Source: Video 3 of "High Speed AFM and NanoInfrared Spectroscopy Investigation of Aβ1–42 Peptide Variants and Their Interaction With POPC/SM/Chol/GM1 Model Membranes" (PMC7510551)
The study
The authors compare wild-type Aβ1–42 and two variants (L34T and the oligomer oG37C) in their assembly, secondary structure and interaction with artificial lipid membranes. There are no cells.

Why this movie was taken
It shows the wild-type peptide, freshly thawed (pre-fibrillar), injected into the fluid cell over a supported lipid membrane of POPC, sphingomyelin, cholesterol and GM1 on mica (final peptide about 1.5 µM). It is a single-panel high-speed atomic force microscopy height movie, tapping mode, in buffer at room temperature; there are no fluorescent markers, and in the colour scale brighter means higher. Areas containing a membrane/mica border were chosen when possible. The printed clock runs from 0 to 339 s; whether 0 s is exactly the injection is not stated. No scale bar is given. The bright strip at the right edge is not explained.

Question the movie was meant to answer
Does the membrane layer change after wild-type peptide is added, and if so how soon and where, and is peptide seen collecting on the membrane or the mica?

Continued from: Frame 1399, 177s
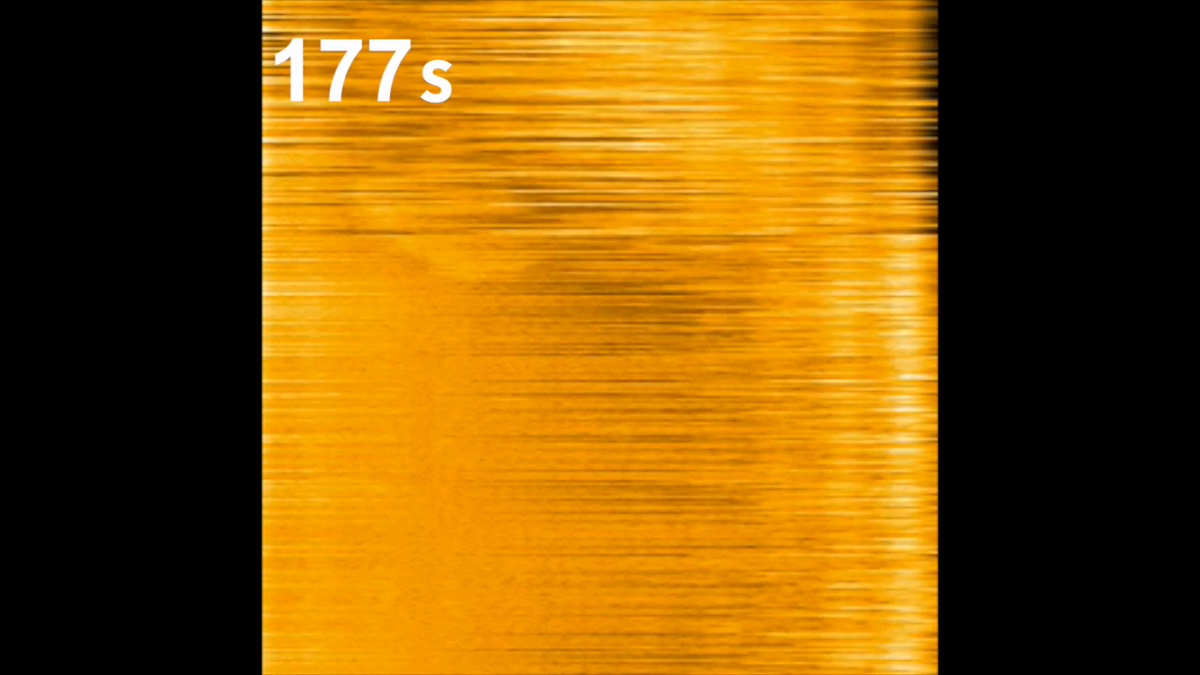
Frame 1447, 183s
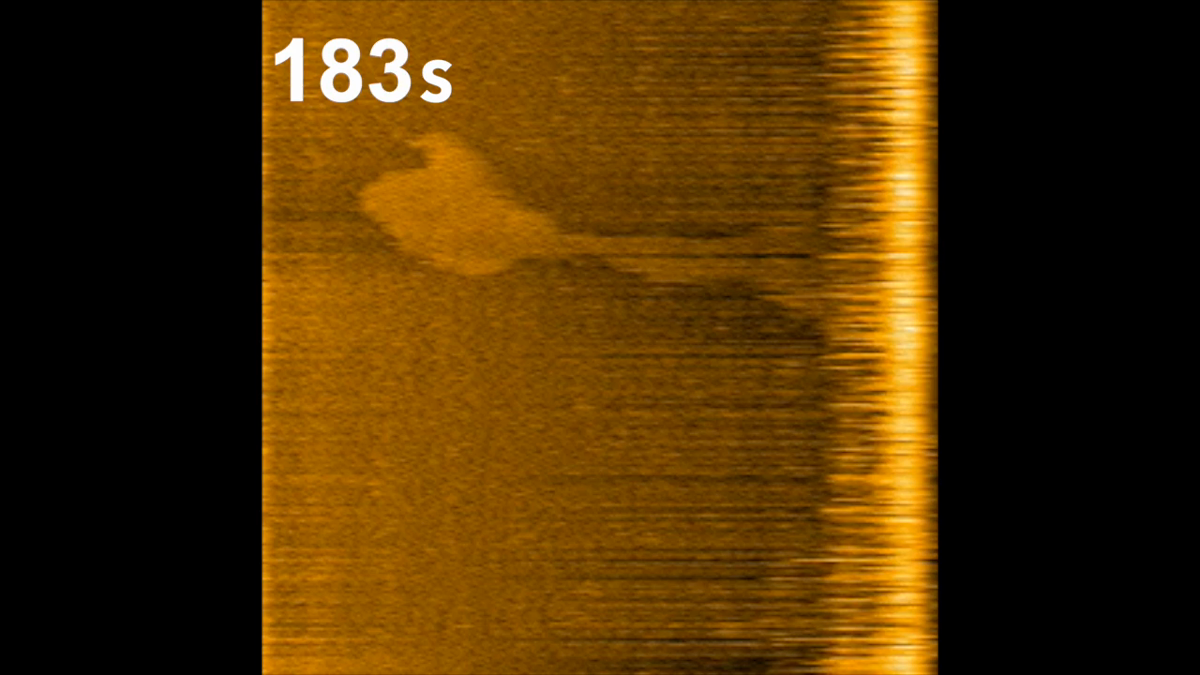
The membrane tongue has survived and its head is nearly stationary, with hooked lobe, angular corner and narrow waist recognisable again from 180 s. By 183 s the waist clearly continues into a strip that reaches toward the far side, so the tongue remains attached. The single dark line through the strip follows the scan direction and is not a new break.

Only two new scans are readable here, and the head's outline barely differs between them. It still has an angular corner and a hook, so the blunting I suggested at 177 s was probably mostly poor tracking. Fluid lipids would be expected to round off such corners, so pinning to mica or slow, ordered lipid at the edge remains a likely reason for the stall. The strip may be less stable: its lower side, nearly straight at 171 s, looks hollowed toward the far end, though streaks there make its edge uncertain.

The floor reads low again beside the tongue, which supports height rescaling rather than a peptide layer at 177 s. The old mid-floor deposit and the sheet fragment remain in place, faint above the noise, so nothing shows further Aβ collecting.

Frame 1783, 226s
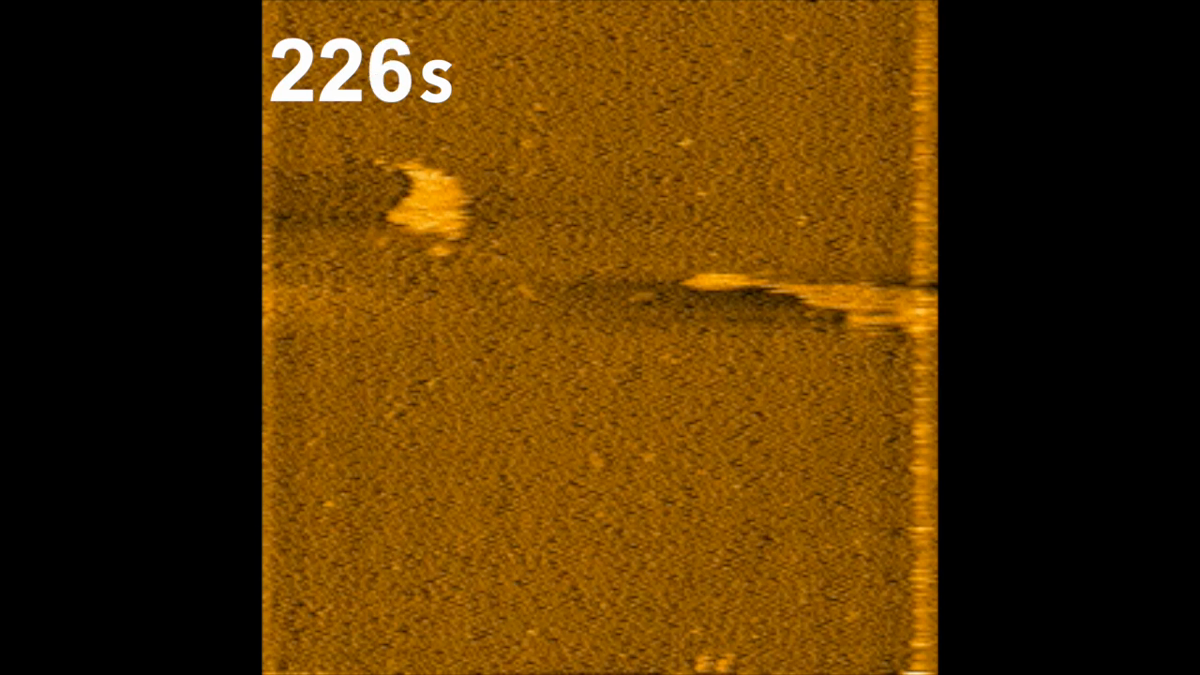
The membrane tongue breaks from its base, and both pieces then shrink. The stall I described at 183 s was only a pause. By 198 s the head has lost its angular far corner and the waist has thinned. By 205 s the connection is barely traceable, and by 212 s bare floor separates the pieces.

By 226 s the detached head is a small ragged island, while the strip's free end retreats and its broad base narrows. The head's hook and a landmark spot on the floor move little, so this is loss rather than drift. Fluid lipid confined to an island would round up while keeping its area, so lipid is probably leaving the surface, with the hook perhaps pinned. Detergent-like extraction by Aβ or removal by the tapping tip could do this.

Small specks lie near the retreating edges and old waist, probably leftover lipid or peptide. Other floor spots stay sparse, partly revealed by reduced streaking. No fibrils or peptide layer appear.

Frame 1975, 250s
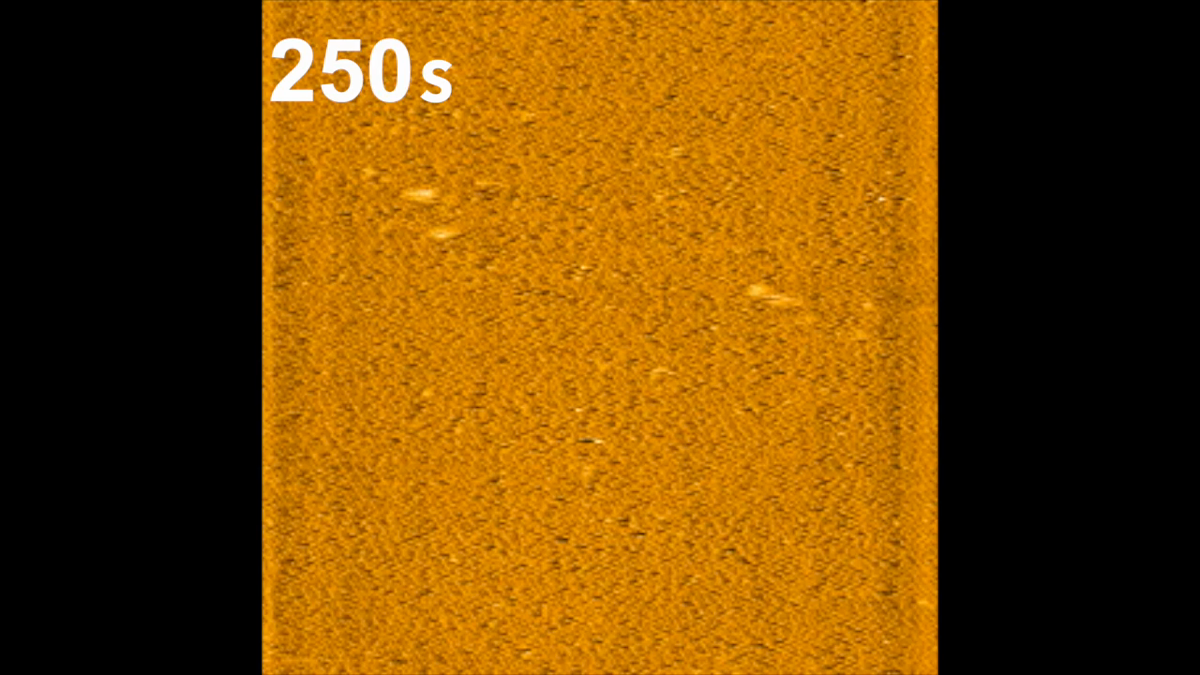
The last pieces of membrane in view lose nearly all their lipid within about 24 s. The detached head first frays, then by 234 s a gap divides it in two. Both halves shrink almost in place, leaving two specks by 250 s. The strip also separates from its base by 234 s, and its free ends then draw inward until only a short remnant is left.

The head's split runs along the scan direction, so the tip may have cut it. The split persists and widens, however, so it is more than one bad line. Each cut exposes new edge, and lipid leaving from edges would consume small pieces quickly. The fragments neither fuse nor visibly spread, which favours loss into solution, through Aβ extraction, tapping or both.

The specks could be pinned lipid or lipid with peptide. The brighter floor probably reflects height rescaling as the membrane disappears, not a peptide layer. Spots on the presumed mica remain sparse, without fibrils.

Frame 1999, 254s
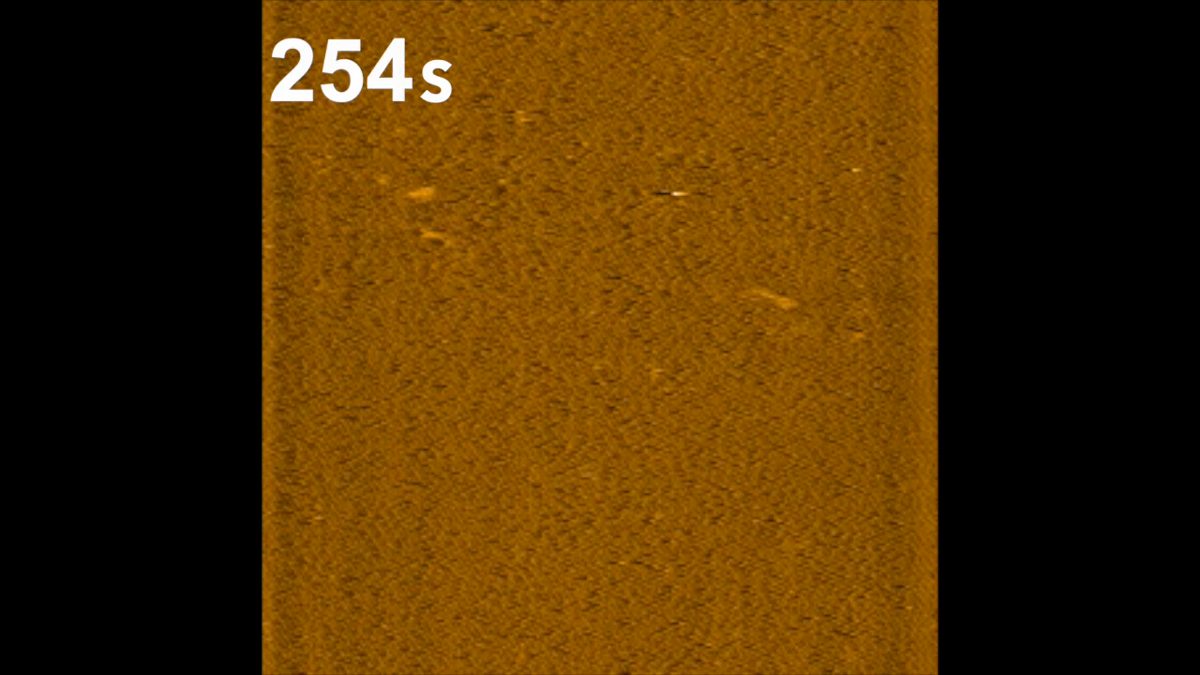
The last membrane remnants are still on the surface, but they shrink little, so the rapid loss up to 250 s has nearly run its course in this field. Only one new scan is added, first readable at 253 s. In it, both specks from the former head stay almost exactly in place, the one nearer the middle of the field perhaps thinner, and the strip's remnant keeps its length but loses the thicker knob at its inner end. These differences are close to the noise, so they hint at continued loss rather than prove it.

Fragments this small would be expected to vanish quickly if they were freely losing lipid, so their persistence fits pinning to mica, or lipid held together with peptide; height alone cannot distinguish these.

The lower-looking floor is probably height rescaling, not material leaving. The new sharp point with dark flanks is confined to about one scan line and is more likely a tip glitch or passing particle than bound Aβ. No fibrils or peptide layer appear.

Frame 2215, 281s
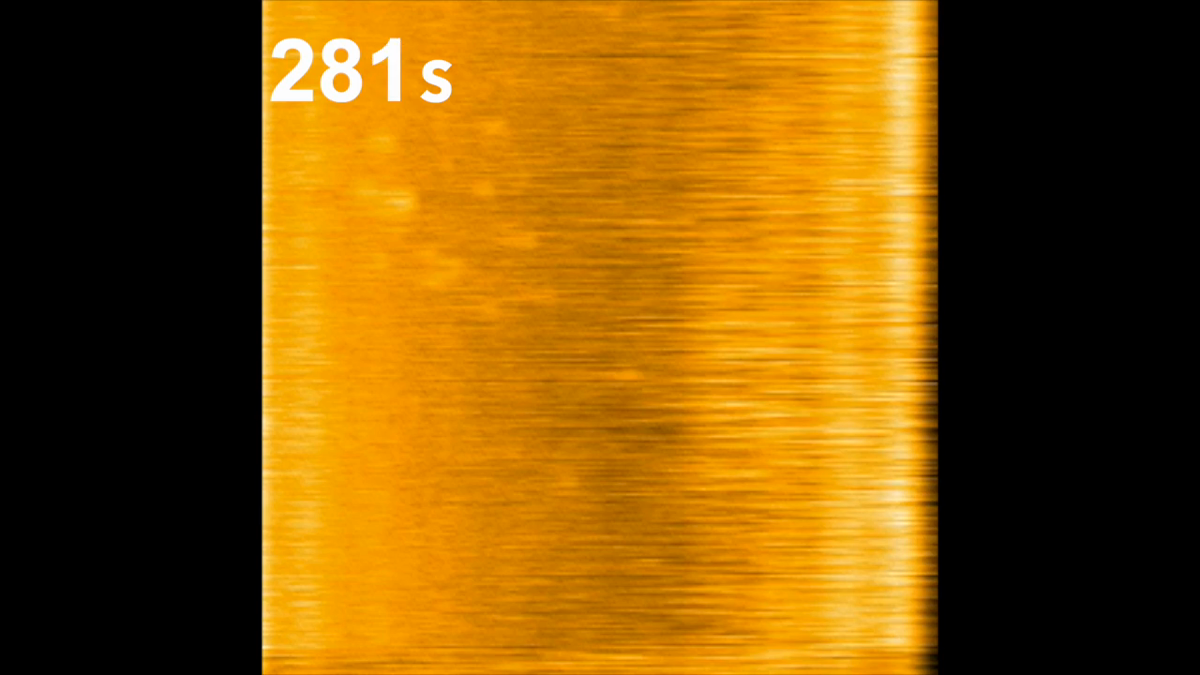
The membrane has dwindled to pinned-looking remnants, while small deposits become more visible on the presumed mica. The larger speck from the former head persists and looks rounder by 262 to 271 s. Its partner loses its streak-like form by 258 s, leaving only small dots nearby by 262 s. The strip's remnant contracts from a slanted streak to a compact patch by 271 s, and at 274 to 275 s only a faint sliver of it shows, about a quarter of the speck's volume when it had matched it before. The speck stays clear in that scan, so the strip's lipid was probably being lost or flattened, although the tip is already beginning to lose steadiness there.

Several floor spots recur at the same places from 262 to 271 s. Some stand where deposits already showed between 214 and 250 s, and others lie on ground that the head or neck had covered, so they may have been uncovered or left behind. Aβ is a candidate for the rest, but lipid debris or better tracking could also explain them. No fibrils form.

Tracking worsens from about 277 s, and at 281 s the larger speck and some spots survive only as blurs. The high margin first seen at 271 s and the broad bands at 281 s are probably scanning artefacts, not returning membrane or a peptide layer.

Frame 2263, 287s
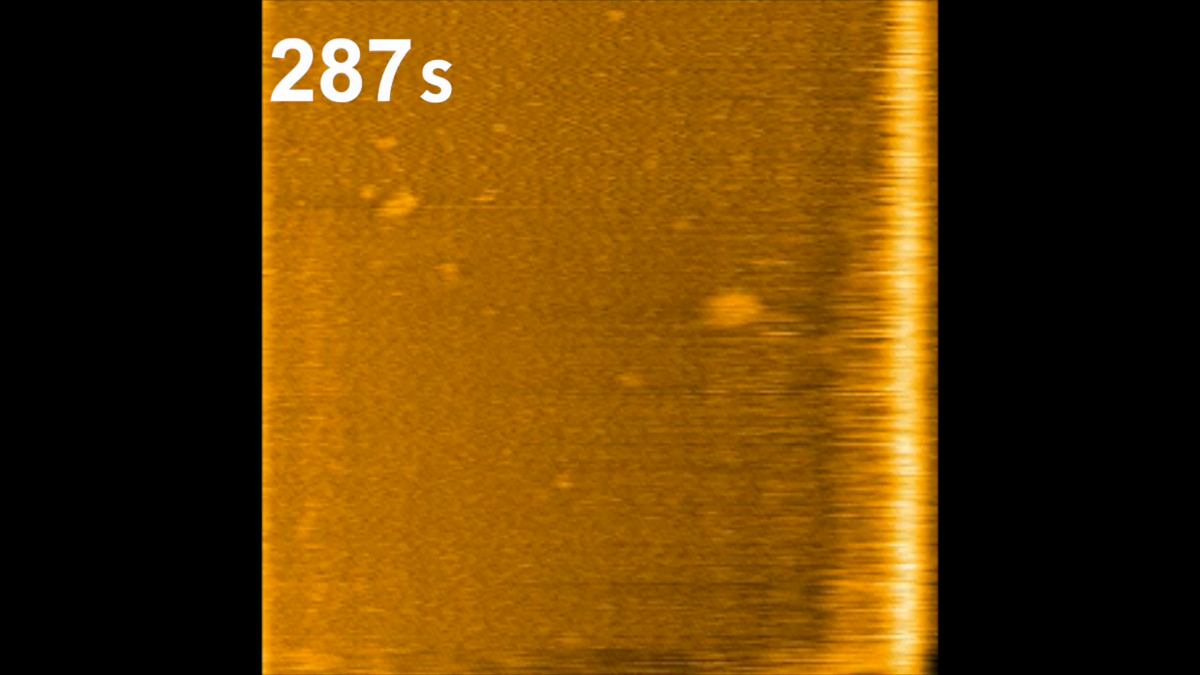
The membrane does not re-form, but material has gathered at one of its remnants. A rounded mound stands at 287 s on the site of the strip's remnant, where only a thin streak lay at 271 s and a faint sliver at about 275 s. A streaked patch at 284 s is its first sign. The mound is now taller than before relative to the head's speck and clearly larger than it, although the scan at 271 s was at least as sharp, so better tracking alone cannot explain it. Lipid, Aβ or an aggregate of both may have settled on the pinned remnant, or the tip may have released debris there while it was tracking badly. Height cannot tell these apart. The site suggests that the leftover lipid, or whatever pins it, was a sticky spot.

The larger speck from the former head keeps its place with a small neighbour beside it. The small floor spots vary in clarity between the two new scans, at 284 and 287 s, so one that fades between the remnants cannot be counted as desorbed, and steady Aβ build-up across the mica is not shown either. The broad high bands shrink to the margin, supporting an artefact. No fibrils or peptide layer appear.

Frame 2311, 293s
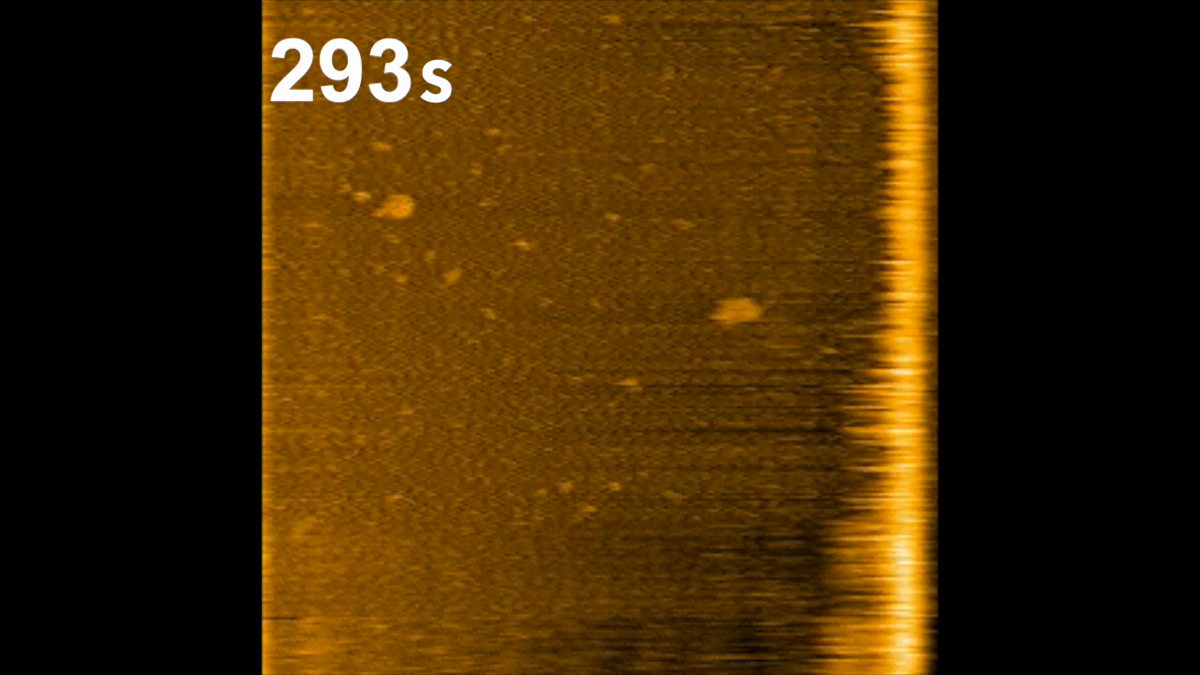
The surface holds a sparse scatter of fixed deposits, and the membrane shows no sign of re-forming. Only two new scans appear, at 290 s and 293 s. The rounded speck left from the former head and the mound on the strip's old site both keep their places. As tracking sharpens, the mound stays clearly larger than the speck, so the gain seen at 287 s was not just blur. The speck's missing upper part at 290 s ends abruptly along a scan line and is whole again at 293 s, so lipid was probably not lost and regained there.

A spot between the two remnants shows faintly at 290 s and clearly at 293 s, and several others that were faint at 287 s also sharpen in place. Better tip tracking explains much of this apparent increase. A loose cluster farther across the floor also becomes readable, but at least two of its dots stand where deposits already showed between 214 and 250 s, so it is probably old material rather than newly adsorbed Aβ. The spots remain separate dots, with no fibrils or peptide layer.

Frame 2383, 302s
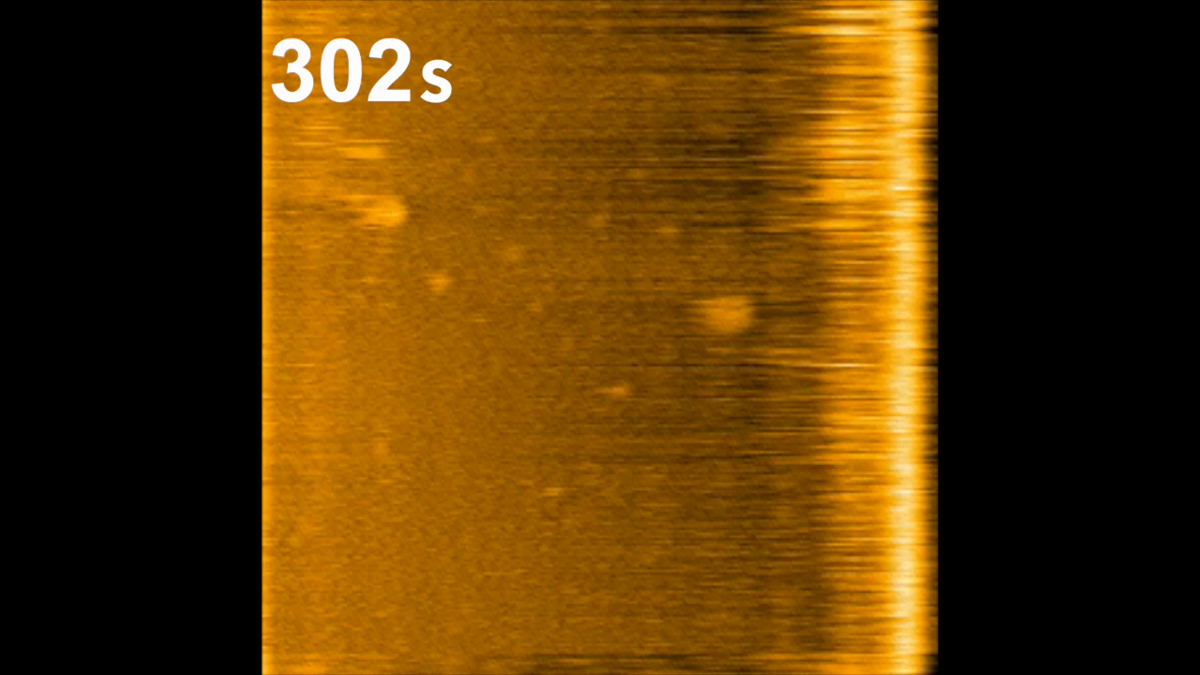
The remaining deposits stay fixed on the presumed mica without building up further, and no membrane re-forms. Three new scans, at 296, 299 and 302 s, show the head's rounded speck and the mound on the strip's old site holding their places apart from a small shared drift. The mound changes from ragged and elongated at 293 s to compact and rounder by 299 s. Trapped lipid could be relaxing its outline, but its larger, softer look at 302 s comes with general blurring and is not evidence of growth.

The loose cluster does not grow: most of its dots are hard to read after 296 s. Since its site carried deposits well before 293 s, uneven tip tracking is a likelier reason than Aβ or lipid leaving. Spots around the speck stay clear through 299 s and then blur, so their fading at 302 s does not show desorption. The widening high margin is streaky and probably a scanning artefact. No fibrils or peptide layer appear.

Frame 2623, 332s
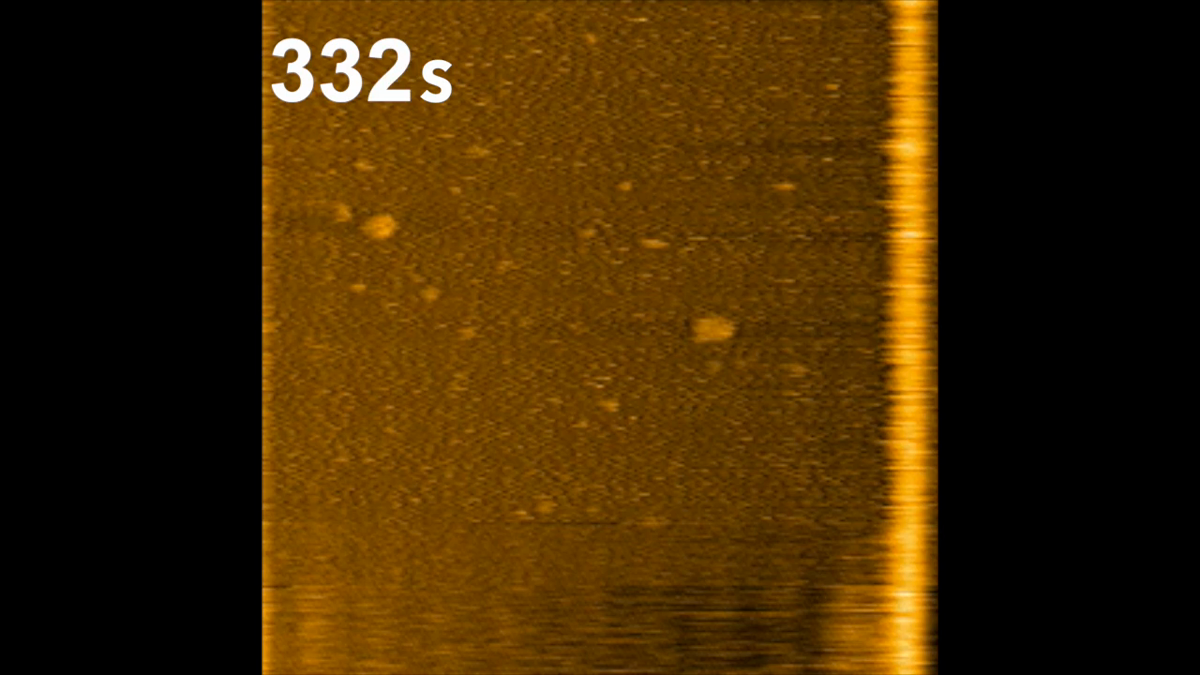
The system has settled into a sparse set of fixed deposits on the presumed mica, with no membrane returning. The head's speck and the mound on the strip's old site persist to 332 s, sharing only a slight drift. The mound slowly shrinks: across comparably sharp scans from 311 to 332 s it loses about a quarter of its outline area while the speck shows no such steady fall. Lipid or loosely held aggregate is therefore probably still leaving it, or the tip is wearing it down.

More small spots are readable at 317, 327 and 332 s, yet many fade at 322 s when tracking softens and then return in place, such as one beside the mound. They were therefore probably bound throughout. One spot between the mound and the high margin is not above the noise before 329 s, then appears at 329 s and again, in the same place, at 332 s. It could be newly adsorbed Aβ or lipid debris, and two scans make a momentary glitch unlikely.

The high margin narrows as tracking improves, supporting an artefact. Without growth of the small spots, fibrils or a peptide layer, any Aβ collecting on mica remains sparse and unidentified.

